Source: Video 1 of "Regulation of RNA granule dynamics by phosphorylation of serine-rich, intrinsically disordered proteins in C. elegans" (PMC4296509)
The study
P granules are the germ granules of C. elegans, clusters of RNA and protein with no membrane. The authors film them in living worms and embryos and test which proteins control their behaviour, using mutants and RNAi.

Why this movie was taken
It is the wild-type (WT) description of the oocyte-to-embryo transition, filmed inside a living, levamisole-anaesthetised adult hermaphrodite. GFP::PGL-1 (green) marks P granules; mCherry::histone H2B (red) marks chromosomes. There is one panel. Labels in the first frame mark an oocyte in the oviduct (left, boxed), sperm in the spermatheca (middle) and a zygote in the uterus (right, outlined); labels also appear in later frames. Each frame is a maximum projection of 11 planes 1 µm apart, taken every 30 s. The printed clock (min:s) runs from 00:00 to 30:30; some file frames are repeats. No scale bar; embryos are about 50 µm long.

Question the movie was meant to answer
What happens to P granules in number, size, brightness and position as an oocyte becomes a zygote, and when do they first change?

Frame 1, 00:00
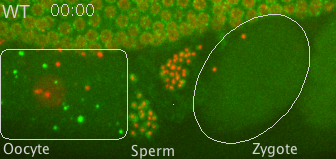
The adult gonad works as an assembly line. In the distal germline, many germ nuclei share a cytoplasm and PGL-1 gathers in small clusters around each nucleus. Oocytes then grow and arrest in meiotic prophase (diakinesis). From other work, sperm-derived major sperm protein triggers maturation: the nuclear envelope breaks down, the sheath contracts, and the oocyte is ovulated into the spermatheca, fertilized and passed to the uterus. P granules have no membrane, so their proteins can exchange with the cytoplasm, and granules can grow, dissolve or reform. The experiment asks which step changes that balance: maturation, ovulation, fertilization or the later polarization of the zygote.

The boxed oocyte has not matured yet: H2B still fills a round nucleus around condensed chromosomes, so the envelope is probably intact. Its PGL-1 sits in roughly ten bright granules of unequal size, mostly scattered through the cytoplasm away from the nucleus. Compact sperm nuclei wait in the spermatheca. The older zygote already has diffuse PGL-1 and no obvious granules, which suggests that they disperse somewhere between these two stages. Two H2B spots on its spermathecal flank are as small and bright as the stored sperm, so they are probably sperm lying against it in the uterus; a much fainter spot near its opposite flank is a better candidate for its own chromatin. The H2B spots outside the oocyte nucleus may be sperm or neighbouring cells.

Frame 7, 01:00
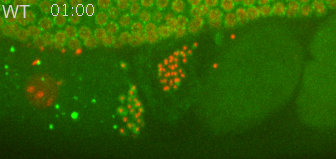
The oocyte is still in its pre-maturation state. H2B still fills a sharply bounded round nucleus, so the envelope has probably not broken down. A third chromosome mass now shows beside the original two, most likely because the nucleus turned slightly. The PGL-1 granules persist: nearly all the bright ones can be matched one for one, including the largest, with no steady shrinkage or fading. Waiting beside sperm therefore has not yet tipped the balance toward dissolution.

What moves is the oocyte's surroundings. The nearer sperm group has shifted closer to the oocyte's leading end, and the H2B spots around its nucleus have slid together away from the spermatheca, much farther than the oocyte's own granules. They are thus probably outside the oocyte: sperm either crawling or carried by the gonadal sheath, whose contractions would fit an approaching ovulation. The zygote remains diffuse. One of its two H2B spots moved relative to the other, so sperm in the uterus is a possibility for either.

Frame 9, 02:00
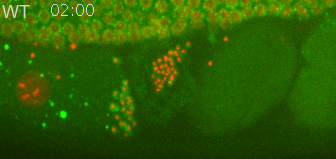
The oocyte is still holding in prophase, with its P granules stable. H2B still fills a smooth, round nucleus, and four chromosome masses can now be separated within it, so the nucleus or its bivalents have probably turned again (six bivalents are expected from other work). The brighter PGL-1 granules, including the largest, persist with no sustained fading or fusion. One small granule that overlapped the nucleus now lies at its edge, so it was probably above or below the nucleus and not anchored to it.

The H2B spots around the oocyte have reversed direction and now shift back toward the spermatheca relative to the nucleus; one has also separated from a granule it overlapped. This strengthens the view that they are sperm outside the oocyte, probably carried back and forth by sheath contractions, although crawling remains possible. The oocyte's apparent retreat is mostly a shift of the whole worm, so ovulation has not begun. The zygote's PGL-1 remains diffuse.

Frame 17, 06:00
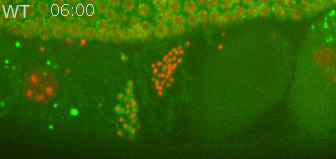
The oocyte is still holding in prophase, while a third, older embryo at the uterine edge of the field now brings its two pronuclei together with P granules already at one end. In the oocyte, H2B still fills a sharply rounded nucleus whose condensed chromosomes keep rearranging, and the largest PGL-1 granules persist. A few small ones fade or leave the imaged volume, too few to call dissolution.

In the older embryo, a surface notch is deepest near 03:00 as PGL-1 granules become visible at one end and the rest of its cytoplasm stays diffuse. By 04:00 two H2B-filled nuclei are in view, well apart; by 05:00 they touch, the notch has smoothed out, and by 06:00 the pair has moved away from the granules. This is probably a polarized one-cell embryo: in other work the pseudocleavage furrow relaxes as the pronuclei meet posteriorly and the pair then moves to the middle (PMC2323969). Because the embryo is cut off, rotation could have brought some granules into view, so their assembly is not established here.

The middle zygote remains diffuse. The two bright H2B spots on its near flank slide together, as crawling uterine sperm could. A dimmer, single spot stays near the opposite flank and is more likely the zygote's own paternal chromatin.

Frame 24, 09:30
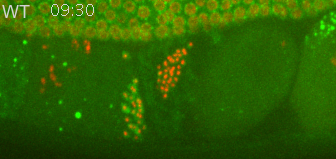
The oocyte has entered meiotic maturation, and its smaller P granules are starting to shrink while the largest persists. The H2B haze that filled its nucleus weakens from about 07:00, is a faint remnant at 08:00 and is gone by 08:30, so the nuclear envelope has broken down. The chromosomes gather and resolve into about five bodies, probably bivalents being captured by the forming meiotic spindle. Over the same minutes the bright granules around the largest one drop from about five to seven to about four, and two that can be followed one for one lose roughly a third to a half of their signal, while the nearby germline does not dim. Breakdown therefore does not trigger abrupt dissolution, but gradual loss probably begins with it; drift out of the imaged volume could add to it. A boundary beside the following oocyte now suggests that my initial count of about ten included some of that neighbour's granules.

The older embryo's round nuclei vanish and condensed chromatin forms a bar, probably a first-mitosis metaphase plate, as more bright granules become visible at the presumed posterior. In the middle zygote, tiny PGL-1 puncta rise above background from 07:30 to 08:30 in both halves, possibly the first reassembly. The two H2B spots on its near flank meet and leave view, as stray sperm would, while the dimmer spot near the opposite flank remains.

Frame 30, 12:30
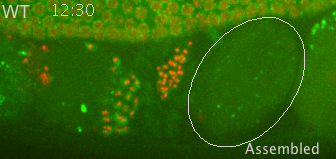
The oocyte now assembles its meiotic chromosomes and seems to begin ovulation. Its separate bivalents draw together by 10:30 and form one compact mass by 11:30, probably on the meiotic spindle. Small PGL-1 granules keep fading over the same minutes, leaving two or three bright ones besides faint specks, while the largest stays bright, so loss is gradual and uneven; exit from the imaged volume could explain some of it. Between 12:00 and 12:30 the nearer sperm group abruptly spreads over the oocyte's leading end, probably because sheath contraction is bringing oocyte and sperm together. The largest granule and a small one look drawn out in the same direction, as expected if the whole oocyte moved while the stack was taken, so this says little about granule stiffness.

The zygote is doing the opposite. Its few puncta multiply to about twenty by 12:00, which supports reassembly; the authors label it "Assembled". These granules are small and scattered through both halves in similar numbers, so reassembly precedes visible segregation. Two faint H2B spots now mark its opposite ends, as maternal and paternal chromatin would: one newly seen at the spermathecal end, the other, at the far end, broader and dimmer than before.

In the older embryo a second H2B body appears nearer the granules at 10:30, consistent with anaphase.

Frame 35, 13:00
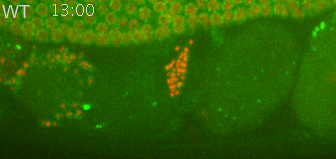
The oocyte is being ovulated: in about 30 s most of it has passed into the spermatheca, with its largest P granule still condensed. The nearer sperm group, which covered its leading end at 12:30, now forms arcs around its rear. Granule-free space between the two sperm groups has filled with diffuse PGL-1 and a few small granules, probably carried in with the oocyte's cytoplasm. The far sperm group is squeezed tighter and shifted slightly toward the uterus.

The largest granule barely moves while the sperm sweep back past it, so the sheath is probably pulling the spermatheca over the oocyte, which refines my earlier picture of the oocyte and sperm being brought together. That granule remains bright, so ovulation itself does not dissolve it at once. Fertilization cannot be seen, and the compact meiotic chromosomes can no longer be told from sperm.

The zygote's small, scattered puncta persist in both halves.

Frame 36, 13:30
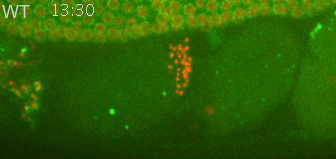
The oocyte has now entered the spermatheca almost completely, and its largest P granule has survived the passage. This granule and a smaller neighbour advance by about a fifth of an embryo's length, while a third, nearer the uterus, moves much less. If these matches are right, the oocyte is shortening and rounding up as its rear is drawn in.

The sperm that ringed its rear now trail in a loose cluster behind it, some streaked by fast motion, probably as the spermathecal entrance closes. The far sperm remain pressed at the uterine side.

The largest granule looks round again. Its elongation has pointed in different directions from one stack to the next and was shared by a neighbour, so it most likely came from motion during imaging, and the granule need not have been sheared. Only about three bright granules remain in a largely diffuse PGL-1 background. Fertilization is likely about now, but is not visible.

The zygote keeps its scattered puncta in both halves. The H2B body near its spermathecal end is sharper, and a soft haze marks the opposite end, so these are probably its maternal and paternal chromatin. The older embryo's edge indents beside its granules, possibly the first cleavage furrow.

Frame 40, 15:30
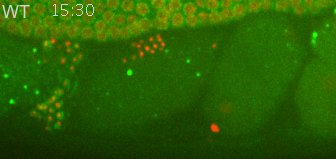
The new egg stays in the spermatheca for about a minute, then turns and begins to press out toward the uterus, its largest P granule still bright. From 14:30 the uterine-side sperm spread into an arc, then slip back along one flank as the egg's leading edge nears the zygote. Its granules swing toward that same flank, so the egg is probably rolling as the spermatheca squeezes it. Four bright granules now show instead of three; rotation probably brought some into view, so my earlier count understated what survived. Behind it, the next oocyte's intact granules follow, with the trailing sperm packed around its front.

The zygote's puncta become asymmetric. Between 13:30 and 14:30 those in the half nearer the spermatheca vanish, while about six remain in the opposite half. The chromatin changes together with this. Near the spermathecal end, one H2B body becomes a swelling haze inside and a bright compact body at the edge by 14:00, probably the maternal pronucleus and a polar body as meiosis ends. The haze at the opposite end, probably paternal, also broadens, so the surviving puncta lie in the paternal half. This could be the first sign of polarity, though rotation out of the imaged volume may contribute.

In the older embryo, the indentation is clearer and now sets a granule-bearing cell apart from a diffuse one, supporting first cleavage with P granules inherited posteriorly.

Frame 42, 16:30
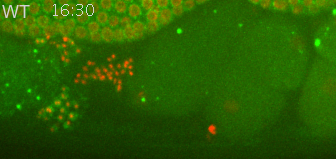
The spermatheca has expelled the new egg into the uterus, and P granules have survived this step too. At 16:00 sperm still line both flanks of the egg. By 16:30 they have regrouped in a compact mass behind it, as expected if the spermatheca has closed and recovered them for the next ovulation. The egg now presses against the zygote and bulges into the neighbouring germline. Its largest granule and two small ones advance along the germline side while others appear at its rear, supporting rolling. The largest is still bright but looks somewhat smaller, so it may be shrinking or tilted out of the imaged volume.

A faint H2B smear travels with the rear granules, so it is probably the egg's own maternal or sperm chromatin.

In the zygote, the rounded H2B haze near the polar-body candidate and the fainter one at the opposite end keep swelling, as forming maternal and paternal pronuclei would. The few remaining faint puncta lie only in the paternal half, so that bias has lasted about two minutes. A notch now cuts into the zygote's flank beside the older embryo, possibly the start of its pseudocleavage furrow, although the new egg's push could also bend it. In the older embryo, two touching granules pass through a dumbbell shape and become one round body, probably by fusion, though overlap is possible.

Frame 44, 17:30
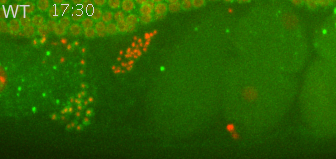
The new egg's P granules seem to be waning now that it is in the uterus: two bright granules at 16:30 become one by 17:00, and a smaller rear granule also disappears. The survivor lies near the egg's rear flank, with two faint granules toward the zygote. It matches the former rear granule in size and brightness and lies where continued rolling would carry that one, so the largest granule has probably turned out of the imaged volume or dissolved. Dissolution is therefore possible but unproven, since 11 µm of depth does not span the whole egg. The rear H2B smear also leaves view, and a compact H2B spot appears near the zygote border; whether it is the same chromatin is unclear.

The zygote's two H2B hazes sharpen into round nuclei, strengthening the case for forming pronuclei, and they draw slightly closer. The notch deepens between them into a furrow, which supports pseudocleavage, a cortical contraction that in other work accompanies polarization (PMC2323969). PGL-1 stays almost entirely diffuse apart from a few faint puncta at the paternal end. The polar-body candidate resolves into two H2B bodies, possibly both polar bodies.

The spermathecal sperm tighten into an oblique band as the next oocyte, granules intact, brings an H2B-filled nucleus into view.

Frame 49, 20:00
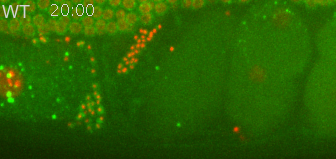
The zygote is polarizing, and its P granules are condensing again at one end. Its two H2B-filled pronuclei close about a quarter of the gap between them at a fairly steady pace, as pronuclear migration gets under way; the presumed maternal one, nearer the polar bodies, covers most of the distance. The pseudocleavage furrow is deepest around 18:00-18:30, when it crosses the zygote between the pronuclei, and is relaxing by 20:00. Tiny PGL-1 puncta multiply around the presumed paternal pronucleus, clearly from 19:00, while the maternal half stays diffuse. They appear where faint puncta had already persisted, so this looks like growth in number of a posterior population. In other work the sperm centrosome marks the posterior and MEX-5 promotes granule loss anteriorly (PMC5262379), so this is probably posterior assembly, although rotation may contribute.

The new egg's remaining bright granule dims sharply by 18:00 and stays weak, supporting dissolution, though it could have turned out of the imaged volume; a second small granule appears at the opposite flank at 19:30. A compact H2B spot emerges beside the first, either the egg's own chromatin or a stray sperm.

The next oocyte advances, still in prophase, its nucleus bordered by large, undissolved granules.

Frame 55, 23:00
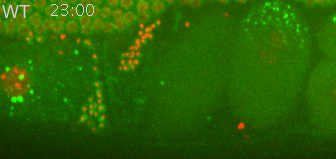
The zygote has completed pronuclear migration, and its P granules now condense strongly at the presumed posterior. Its maternal pronucleus approaches slowly at first, then covers most of the remaining gap between 20:30 and 21:00, at roughly 20 µm/min, consistent with dynein pulling along sperm-centrosome microtubules. The remaining waist of the pseudocleavage furrow relaxes by about 22:00, and the joined pronuclei then move back toward the centre. PGL-1 puncta multiply and brighten most from 22:00, forming a posterior cap. Because they stay behind while the pronuclei leave, the granules are not simply attached to them. Sustained brightening favours local assembly and growth over rotation, with MEX-5 probably opposing condensation anteriorly.

The new egg's two small granules fade further, strengthening the case for dissolution.

The next oocyte remains in prophase. Two large granules beside its nucleus appear merged around 22:00 but separate by 23:00, so they probably only overlapped; this weakens my fusion reading at 16:30 in the older embryo.

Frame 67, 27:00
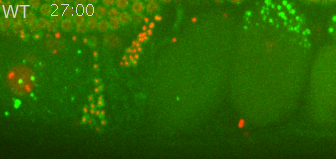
The zygote goes through its first mitosis up to anaphase while its posterior P granules keep growing. Its joined pronuclei blur into one central haze by 24:00, and a compact H2B body appears at 25:00 that sharpens into a bar by 26:00, probably the metaphase plate. Between 25:00 and 26:30 this plate moves about 9 µm along the axis, from just anterior of the zygote's middle to posterior of it, while the polar bodies and the zygote's outline stay put. The spindle is therefore being displaced toward the granules, which in other work makes the posterior daughter smaller (PMC2323969). By 27:00 the bar has split into two dimmer parallel bodies about 2 µm apart, so anaphase has probably begun. Meanwhile the fine puncta of the cap become larger, brighter granules near the cortex, and the cytoplasm between them and the chromosomes clears. Their summed signal about doubles, so PGL-1 is probably still condensing from the cytoplasm; coalescence may add to their size. The authors label this embryo "Polarized".

The new egg keeps at most one weak granule within diffuse PGL-1 and is labelled "Disassembled". A second H2B spot creeps along its spermathecal flank, either chromatin or a stray sperm.

In the next oocyte, still in prophase, the largest granule pair moves off the nuclear edge, which fits perinuclear granules detaching before maturation. The pair touches and separates, then overlaps again, so fusion remains unproven.

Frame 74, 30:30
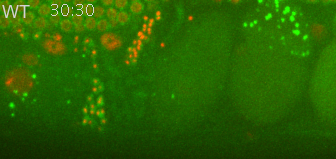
The zygote is segregating its chromosomes while its P granules stay posterior. The two faint H2B bodies move steadily apart along the axis toward the granules, from about 6 µm at 27:30 to 9 µm at 29:00, which confirms anaphase; no cleavage furrow shows yet. The granules now look somewhat fewer, rounder and more separate, with an arc at the cap's edge, consistent with coarsening by fusion or PGL-1 exchange. One presumed polar body slides along the anterior edge and is gone by 30:00 as several other nuclei sharpen, so a focal shift or rotation may exaggerate the drop in number.

The new egg remains almost wholly diffuse, with one weak punctum. In the next oocyte, still in prophase, the large overlapping pair separates by 28:00, further weakening fusion; its granules then look smaller, again possibly from the focal shift.

Across the movie, smaller oocyte granules begin fading at maturation, while the largest survive ovulation and disappear from view only in the uterus; scattered reassembly precedes one-sided survival and then posterior growth.

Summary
P granules are membraneless, so PGL-1 can shift between granules and cytoplasm as the cell's state changes. Two eggs together show this cycle. The boxed oocyte kept bright, scattered granules while in prophase. Its nuclear envelope broke down by 08:30 and its chromosomes compacted by 11:30, and over these minutes its smaller granules faded. The largest granule survived passage into the spermatheca (13:00–13:30) and expulsion into the uterus (16:30). Remaining granules then disappeared or weakened from 17:00 to 20:00, leaving almost wholly diffuse PGL-1. Other work likewise describes disassembly as the oocyte is ovulated (PMC5262379).

The older zygote began diffuse and formed scattered puncta (from about 07:30, about twenty by 12:00). Those in its maternal half vanished between 13:30 and 14:30, as its pronuclei formed, while a few stayed in the paternal half. A pseudocleavage furrow came and went (16:30–22:00), and the paternal-end granules multiplied into a posterior cap as the pronuclei met and recentred (21:00–24:00). The spindle then shifted toward the cap (25:00–26:30) and anaphase began about 27:00. In other work, MEX-5 promotes anterior dissolution. A third embryo, polarized early on, brought its pronuclei together (04:00–05:00) and apparently cleaved with its granules in one daughter (13:30–15:30).

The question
Largely answered. The oocyte had about five to eight bright granules of its own. They fell to about four at 07:30–09:30 and two or three by 12:30, although about four bright ones showed when the egg turned at 15:30; two small ones remained at 20:00 and one weak punctum at 30:30. Scattered at first, they showed no polar bias before loss. The first lasting change is fading of small granules from 07:00–08:00, as the envelope breaks down and before ovulation; the largest goes from view only in the uterus. The zygote went from none (00:00) to about twenty small puncta spread over both halves (12:00), about six in the paternal half only (15:30), then about thirty larger, brighter posterior granules (23:00–24:00) that coarsened slightly by 30:30. Rolling and 11 µm of depth blur counts, fertilization is invisible, and no single egg completes the cycle.

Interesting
1. The zygote's puncta became one-sided by 14:30, about two minutes before the furrow appeared and well before the cap grew. Loss of maternal-half granules may thus be the first visible polarity, with posterior growth a later, separate step. In a separately filmed wild-type zygote of this study, puncta still lie in the anterior when the furrow is already present, so timing may vary. Moderately sure, since rotation could hide puncta. Test: full-depth imaging of single eggs with a MEX-5 marker, with and without *mex-5/6* RNAi.

2. In the older embryo two granules passed through a dumbbell shape into one round body (13:30–16:30), as liquids fuse, yet large granules in the next oocyte touched or overlapped and separated (22:00–28:00). In other work PGL-1 is liquid-like in arrested oocytes while MEG-3 is gel-like (PMC9434171), so a gel-like component could resist fusion. Low to moderate confidence, because projection fakes contact. Test: fast three-dimensional imaging and photobleaching in both stages.

3. Sperm on the oocyte side carry green-channel signal around their chromatin throughout, while the uterine-side group shows less. This could be residual PGL-1, different sperm maturity, autofluorescence or depth. I am confident of the difference, not its cause. Test: image sperm lacking GFP, and stain for endogenous PGL-1.

